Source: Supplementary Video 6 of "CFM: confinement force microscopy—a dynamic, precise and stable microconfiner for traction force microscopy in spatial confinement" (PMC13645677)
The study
The authors build a motorised device that holds live cells between two bead-filled polyacrylamide gels, sets the gap between the gels, and measures the stresses cells exert on the bottom gel.

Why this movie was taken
It is a proof-of-concept test with immune cells between gels of different stiffness. The cells are neutrophils differentiated from mouse HoxB8 progenitors. Left: 3D side view; green is Lifeact-GFP (actin), red is fluorescent beads in the gels. The label gives 114 kPa for the upper gel and 1.2 kPa for the lower. Middle: top-view map of lateral (in-plane) stress on the bottom gel, 0 to 300 Pa, with arrows. Right: normal (vertical) stress on the bottom gel, -200 to 200 Pa; positive means pushing into the gel, negative pulling up. Spinning-disk imaging at 37 °C. The printed clock runs from 00:00 to 07:20 min; the frame interval is not stated. Scale bars 20 µm.

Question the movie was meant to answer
How does a neutrophil behave between two gels of different stiffness, and what lateral and normal stresses appear on the bottom gel over time?

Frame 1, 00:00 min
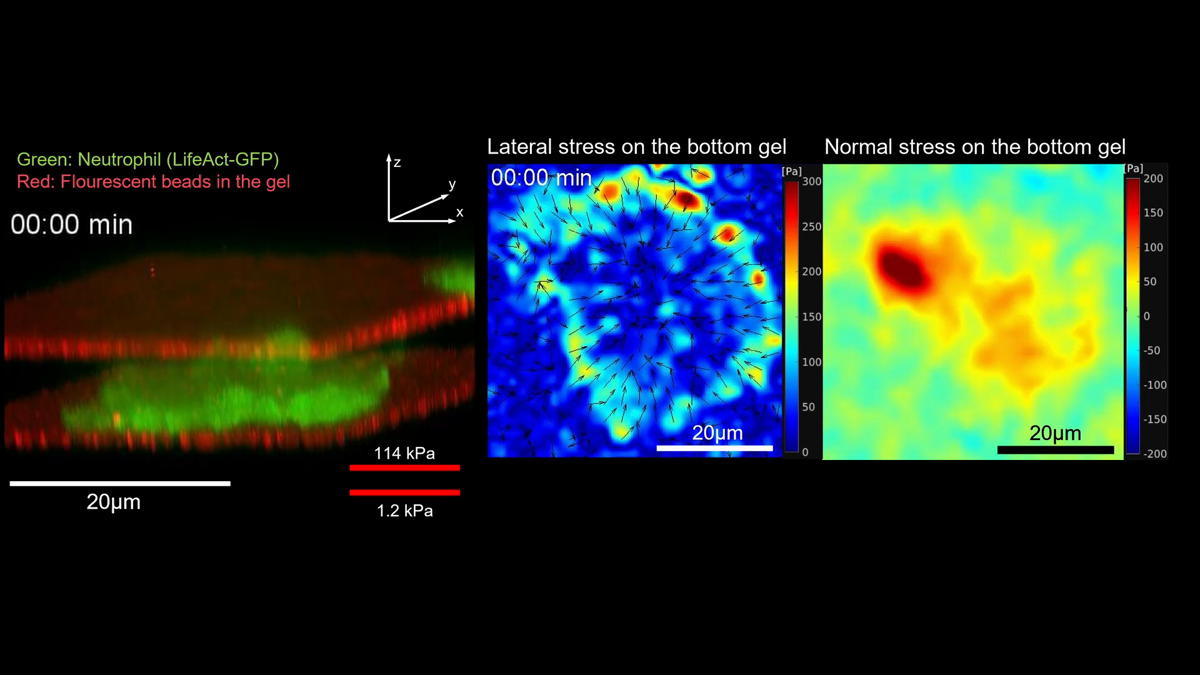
A neutrophil is held between two gels, the upper almost 100 times stiffer than the lower. Neutrophils in tissue squeeze through tight spaces: branched actin growth pushes the membrane outward, myosin II contracts the cortex, and integrins or simple friction pass these forces to the surroundings. Stresses of a few hundred pascals should barely strain a 114 kPa gel but measurably deform a 1.2 kPa one, so the soft floor reports the forces while the ceiling acts as a nearly rigid stop. The experiment asks how the cell pulls and pushes on that floor over time.

The cell is already flattened and widely spread: its traction ring is about 40 µm across, and its base looks about 30 µm wide in the oblique view. Lifeact-marked actin is richest along the soft gel, and a fainter body reaches the ceiling. A second labelled cell lies at the edge of the field. The main cell is contracting: lateral stress forms a ring at its margin, mostly directed inward, with patches near 300 Pa along one side and little in the centre. It also pushes down, broadly at about 50–100 Pa and above 200 Pa at one focus just inside the margin. With a ceiling to brace against, this net push is possible. The focus could be the stiff nucleus being squeezed or a local actin protrusion; no nuclear marker separates these.

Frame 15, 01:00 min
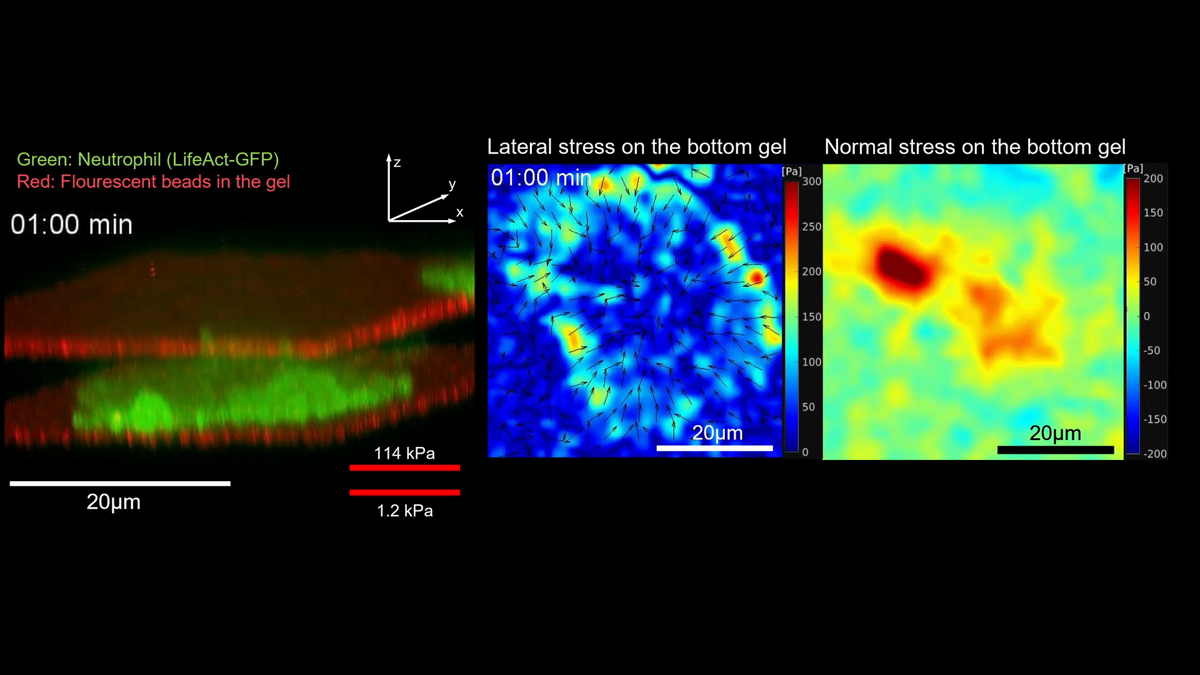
The neutrophil rebuilds its actin within tens of seconds while its contractile hold on the soft gel partly relaxes. By 00:30 a dense actin-rich lobe stands up on one side of the cell; it overlaps ceiling level by 00:45 and has sunk by 01:00, as a smaller dome appears toward the other side. Such speed and dense Lifeact signal suggest a burst of branched-actin growth followed by disassembly or retraction. The oblique view mixes height with depth, so the lobe could be a tall ruffle or a wave of actin sweeping across the basal contact. A pressure-driven bleb that later filled with actin is also possible: the actin image at 00:15 repeats the first one, so the lobe's start was not seen.

Inward pulling peaks at discrete marginal sites around 00:15, then weakens at most of them, suggesting adhesions release or contractility drops locally. The strong pushing focus stays put, whereas the broader push first strengthens as a band leading from it, then narrows to a separate patch above 100 Pa. The focus's persistence makes a short-lived protrusion a less likely cause; a compressed nucleus fits better but remains unproven.

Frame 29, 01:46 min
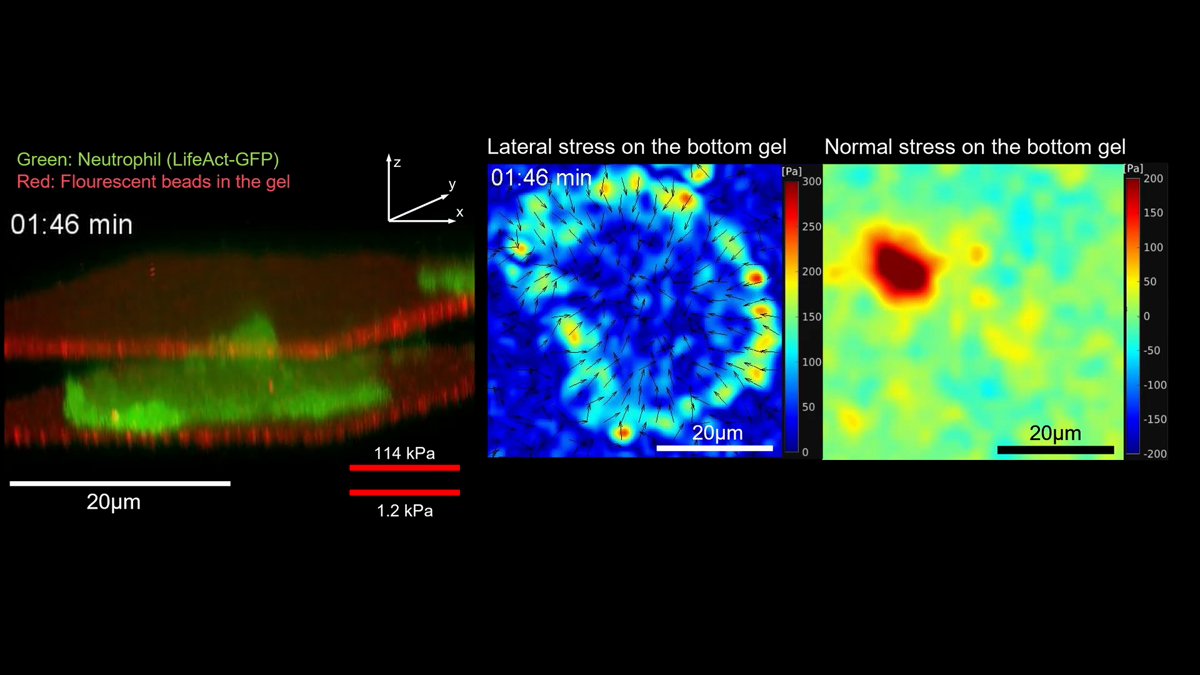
The neutrophil stops pushing on most of the floor and then re-engages its margin. The broad pushing patch is weaker by 01:16 and nearly gone by 01:31, as the wider actin dome flattens. That push was already present at 00:00, before the dome appeared, so the dome cannot be its only source. Inward traction is also low at 01:16–01:31, so a drop in actomyosin tension and internal pressure may have contributed. From 01:31 traction returns, and by 01:46 small sites of 200–300 Pa dot the rim while the centre stays weak, suggesting new or strengthened adhesions loaded by actomyosin. The broad push does not return with it, so tension alone does not set the push.

The strong focus persists and even broadens. A dense basal actin patch also persists near one end of the cell, but an approximate match of the oblique view to the stress map places it away from the focus, so it is a doubtful cause. A compressed nucleus remains possible.

Meanwhile an actin-rich lobe grows at ceiling level. It overlaps the upper gel in this oblique view, but probably spreads along its surface rather than entering so stiff a gel.

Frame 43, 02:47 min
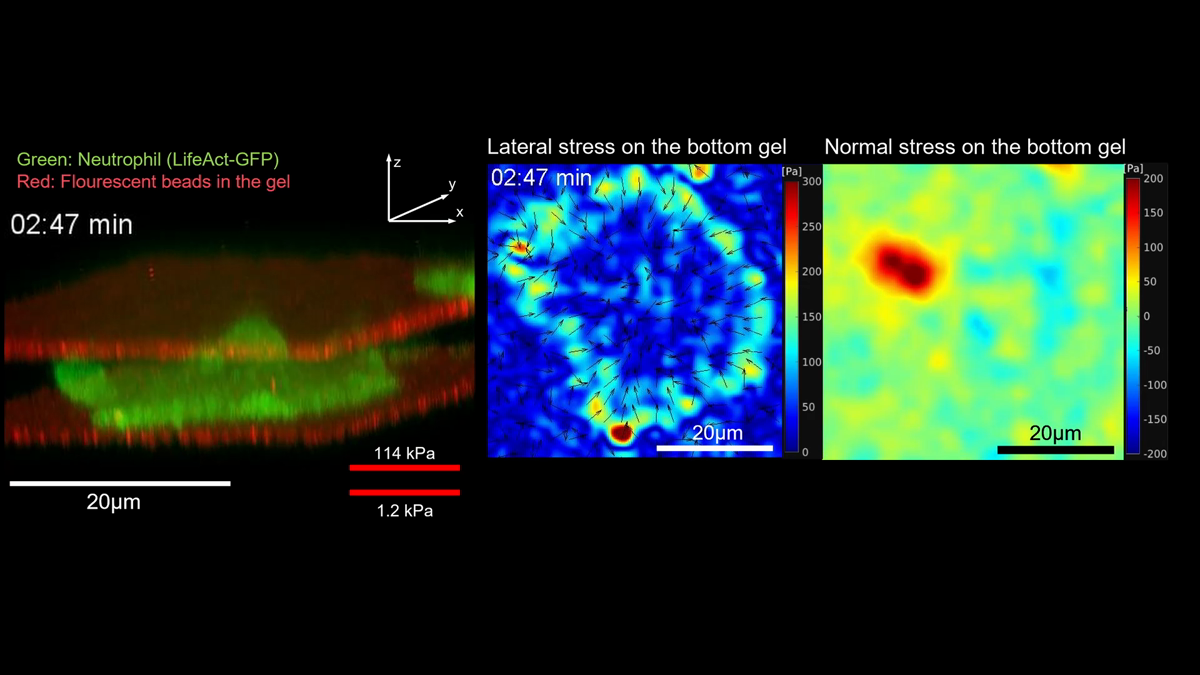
The neutrophil shifts one end from the soft floor toward the stiff ceiling while concentrating its grip on fewer sites. At that end, the actin-rich base draws inward from 02:16, and an upper lobe extends until by 02:47 it overhangs the base beneath the ceiling. This probably combines basal release or contraction with new branched-actin growth above. The central ceiling-level lobe thins at 02:01, then regrows.

Two tall actin-rich structures appear by 02:01 and sink by 02:32, probably folds or ruffles built and dismantled within about 30 s. They leave little lasting push on the floor.

Traction peaks on one flank fade after 02:01, whereas two rim sites strengthen, one beyond 300 Pa, suggesting adhesion turnover transfers load to the surviving anchors. The strong pushing focus shrinks somewhat but persists after the dense basal actin patch has dispersed by 02:47, so that patch is unlikely to sustain it. A compressed nucleus is still possible but unproven. Upward pulls near 50 Pa remain close to background.

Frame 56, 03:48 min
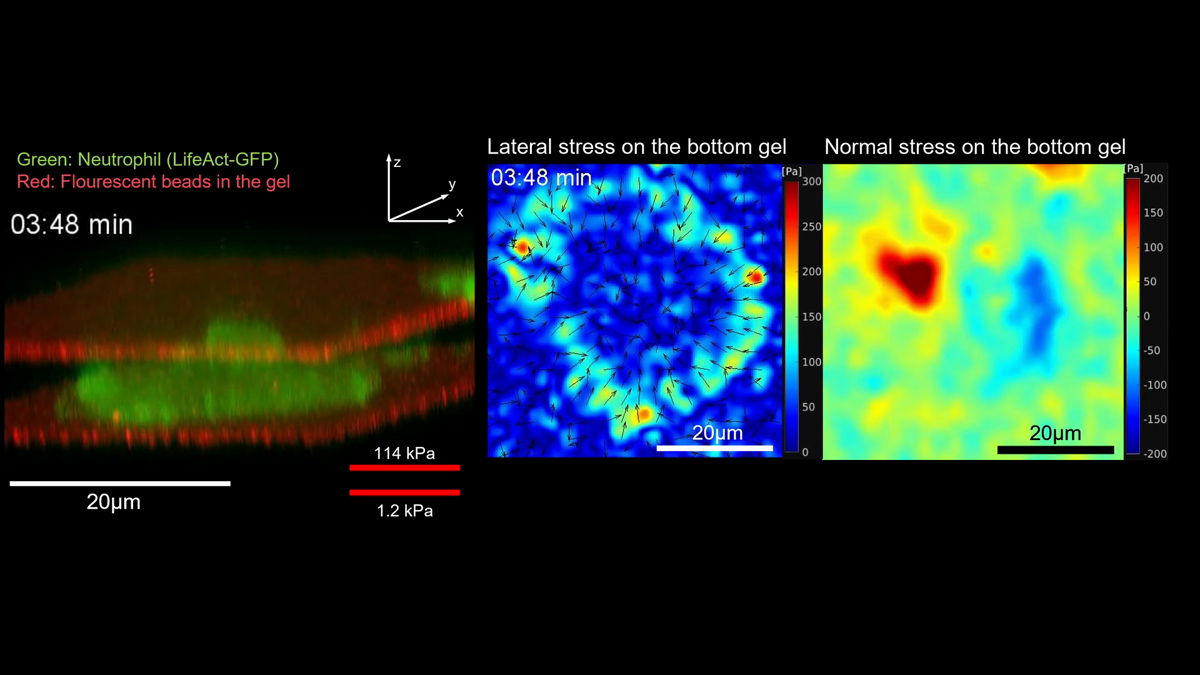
The neutrophil becomes more compact and now pulls up on part of the soft floor while pushing down elsewhere. An upward pull appears by 03:02 on the side opposite the pushing focus, forms a band by 03:17, dips at 03:32 and reaches about 100 Pa at 03:48, now clear of background. The cell probably bridges both gels, so contraction between ceiling and floor adhesions could lift the floor; a tilting cell pivoting about its pushing focus is another possibility.

Meanwhile both ends draw inward, the ceiling-side overhang retracts after 03:17, and the dense basal actin becomes less distinct, suggesting contraction and actin disassembly. The strongest rim anchor fades from above 300 Pa as a neighbouring site about 5 µm inward takes over. That site was already loaded at 03:02, so load transfer fits better than sliding. Another anchor strengthens on the pulling side. The pushing focus outlasts this remodelling, consistent with a compressed nucleus but still not proof.

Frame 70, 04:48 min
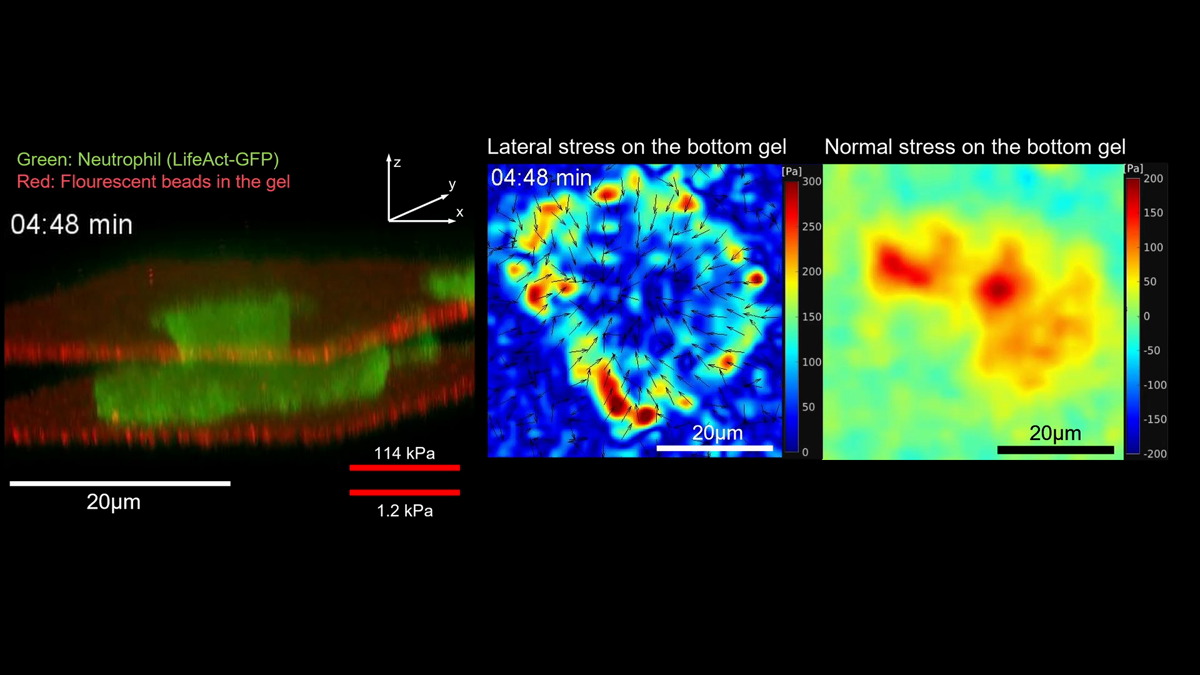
The neutrophil reverses its vertical force, pushing where it had been pulling up, while tightening its grip on the soft floor. Between 03:48 and 04:03 the upward pull becomes a broad push of about 50–100 Pa, the largest step in vertical stress so far, although actin changes no more than usual. The change is confined to the contact, so a shift of the whole map does not explain it. In the same step the original focus shrinks from about 45 to 11 µm² above 150 Pa. This suggests that focus and cell share load, but the broad gain far exceeds the loss, so added compression against the ceiling fits better than rocking alone. Within the broad push, a second focus approaches 200 Pa by 04:48.

Marginal traction strengthens progressively, first along one flank. By 04:48 sites there exceed 300 Pa and strong anchors ring much of the cell, suggesting adhesion reinforcement and rising actomyosin contraction, which would also raise internal pressure.

The ceiling-level actin lobe widens from about 7 to 13 µm. One basal end reaches toward faint actin beside it, probably a neighbouring cell, then becomes blunter and taller. In dendritic cells, compression triggers a central actin pool that pushes outward (PMC12307229); the second focus could be similar, or a shifted nuclear lobe.

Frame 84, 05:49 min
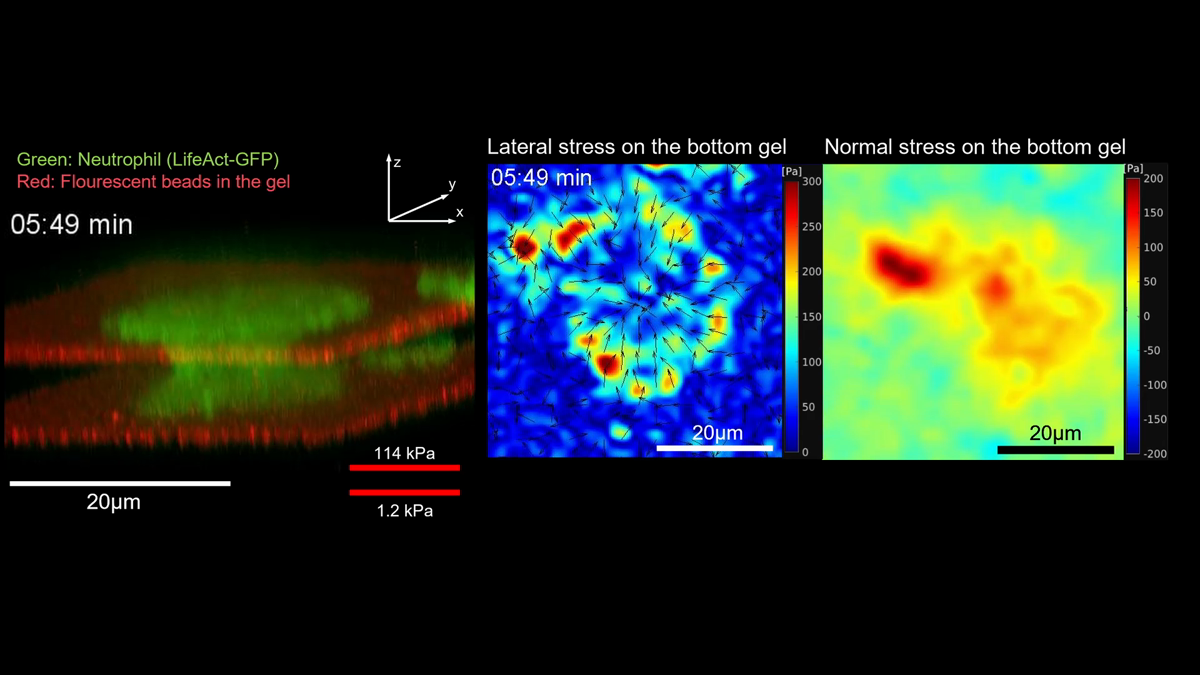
The neutrophil withdraws from the soft floor and spreads along the stiff ceiling, extending the shift begun at one end earlier. Its base shortens from about 27 to 18 µm, with clear retraction by 05:19, while the ceiling-level actin lobe roughly doubles in width to about 24 µm, mostly by 05:34.

Floor traction keeps strengthening while the base is already drawing in: the area above 100 Pa is greatest at 05:19, about a fifth above 04:48, then falls below its 04:48 level by 05:49. Anchors along one flank shift inward, a band of inward pull crosses the cell at 05:19 and disappears by 05:34, and only a few rim sites still exceed 250 Pa. Actomyosin contraction with adhesion release probably drives the withdrawal, while branched actin spreads the lobe or contraction squeezes cytoplasm upward. Stiffness sensing is possible: confined neutrophils migrate toward stiffer gel and need myosin II to do so (PMC11643633), but one cell cannot show it here.

The newer, central pushing focus fades from about 200 to near 120 Pa, favouring a transient protrusion. The long-lived marginal focus strengthens past 200 Pa beside two strong anchors, so local contraction may help sustain it. The broad push dips, then partly recovers by 05:49, so the cell remains braced between gels.

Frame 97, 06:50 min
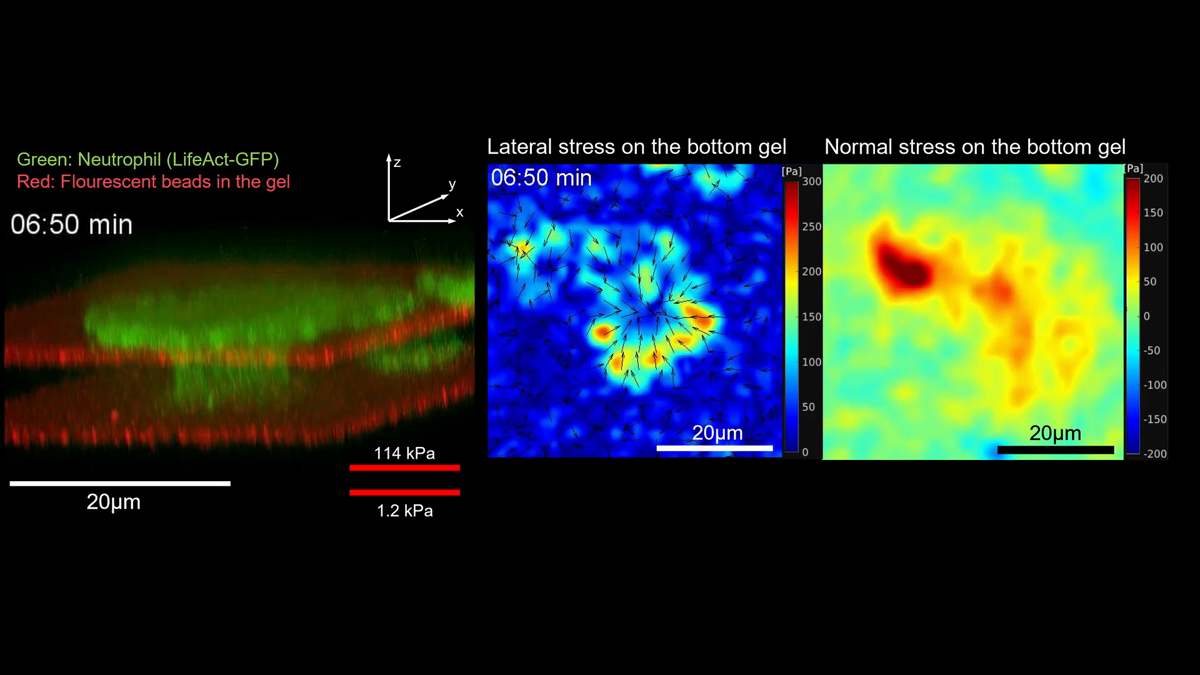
The neutrophil continues transferring itself to the stiff ceiling, leaving a narrow stalk down to the soft floor. Its base shrinks steadily from about 18 to 10 µm in the oblique view, while the ceiling-side lobe widens from about 24 to 30 µm at both ends, mostly by 06:35, probably through branched-actin growth plus cytoplasm drawn from below.

The floor anchors release unevenly. Of the two beside the marginal pushing focus, the inner one fades first, whereas the outer one is still strong at 06:35 and falls to about 200 Pa by 06:50. The strongest anchor on the opposite flank falls from above 300 Pa after 06:20. By 06:50 the main traction forms a smaller ring of roughly 200–250 Pa sites converging on one point, with one flank newly strengthened, so the stalk still contracts as load passes between adhesions. That ring is about 20 µm across, wider than the visible stalk, so a thin foot may spread beyond it.

The broad push narrows into a weaker band, but the marginal focus strengthens above 200 Pa. It lies about 15 µm from the convergence point, with weaker traction of its own nearby. It may be a second foot of this cell or another contact; a nucleus that has moved up with the body fits less well.

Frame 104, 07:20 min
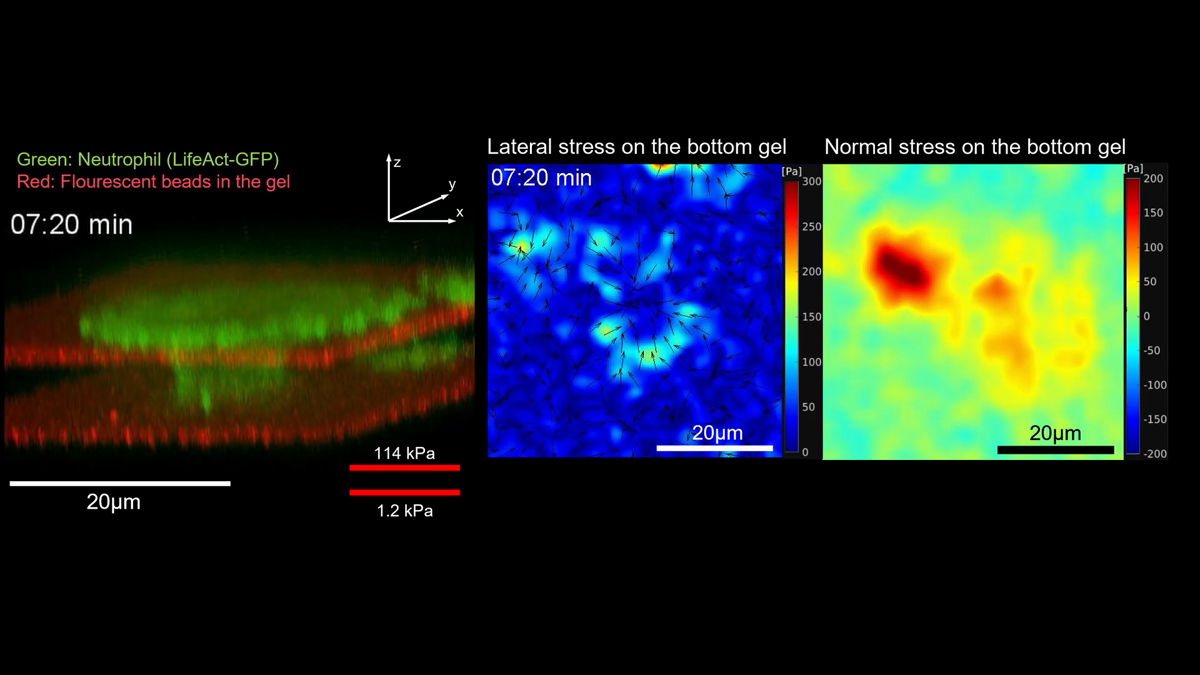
The neutrophil lets its grip on the soft floor decay while its larger part stays spread under the stiff ceiling. Inward traction falls around the ring, first at the flank that had recently strengthened (about 250 to 160 Pa by 07:05). The remaining anchors weaken by 07:20, leaving roughly 100–150 Pa. Most sites fade in place, so adhesion release or reduced actomyosin tension fits better than sliding.

The stalk is still about 10 µm wide but thins unevenly by 07:20, leaving a narrow actin-rich strand reaching lowest at one edge, probably a last attachment or retraction fibre. The ceiling-side lobe hardly widens, so spreading has stalled while release continues.

No upward pull accompanies release. The broad push only weakens to patches near or below 100 Pa, so anchors are probably unloading rather than being torn off. The marginal focus dips at 07:05 and is again near or above 200 Pa at 07:20. Traction arrows beside it converge on a small site of their own, apart from the stalk's ring. That fits a second foot of this cell or another small contact, but no separate labelled body is evident on the floor there. The cell ends still attached, so complete transfer to the stiff gel remains unproven.

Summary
The neutrophil is braced between a soft floor and a nearly rigid ceiling. Actin growth probably extends it, actomyosin contraction pulls its adhesions inward, and pressing on the ceiling lets it push on the floor. At 00:00 a ring of inward traction about 40 µm across marks its margin; its base looks about 30 µm wide in the oblique view. Dense actin structures then come and go within tens of seconds, while traction passes between rim sites (00:30–02:47).

By 03:48 the cell is more compact and pulls part of the floor up at about 100 Pa. By 04:03 that region is pushed down instead, and by 04:48 many rim anchors exceed 300 Pa. Traction is most extensive at 05:19, while the base is already retracting. The base narrows to about 18 µm by 05:49 and 10 µm by 06:50, while the ceiling-side lobe widens to about 30 µm. At 07:20 floor traction has fallen to roughly 100–150 Pa, but a thin stalk remains. One marginal pushing focus persists throughout, with changing strength.

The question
Partly answered. This neutrophil remodels continuously and moves most of its body from the soft floor to the stiff ceiling (00:00, 05:49, 07:20). Lateral stress forms an inward-directed ring of changing anchors, locally above 300 Pa, that shrinks with the base and weakens (01:46, 05:49, 07:20). Normal stress is mostly downward, about 50–200 Pa or more, with one brief upward pull near −100 Pa (03:48). Vertical force can therefore change sign while the inward ring persists. A companion movie with the gels reversed also shows a neutrophil leaving the soft gel, there the upper one, for the stiff lower one, so the direction is not simply upward. Confined neutrophils also migrate toward stiffer gel elsewhere (PMC11643633). Still, two example cells without an equal-stiffness control do not prove that stiffness guides the transfer, and forces on the ceiling are unmeasured.

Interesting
1. The marginal pushing focus outlasts retraction of the base (00:00–07:20), but it shrinks sharply at 04:03, just as the broad push appears. That coupling argues against wholly independent debris. A second foot of this cell or another contact could explain the small converging traction site beside it late on; no separate labelled body is evident there. In a companion movie of tightly confined neutrophils, small traction rings commonly surround a push. Confidence: high in persistence, low on identity. Test: image nuclei and membranes, then remap stress after removing the cells.

2. Traction starts rising before the main withdrawal (04:18–04:48) and peaks during it (05:19). Contraction might pull the base in and overload its adhesions, or a regulated release might follow. Confidence: high in the overlap, low in causation. Test: image myosin II and integrins at shorter intervals, and inhibit ROCK or myosin.

3. The cell switches from pulling up to pushing down between 03:48 and 04:03, while inward traction persists and actin changes no more than usual. Internal pressure, an actin protrusion, cell rocking or a small change in the gap could cause this. The actin images repeat at 00:15 and 04:18, so actin and stress are not perfectly matched in time. Confidence: moderate that the reversal is real, low on mechanism. Test: measure stress on both gels and the gap, with Arp2/3 and myosin inhibition applied separately.

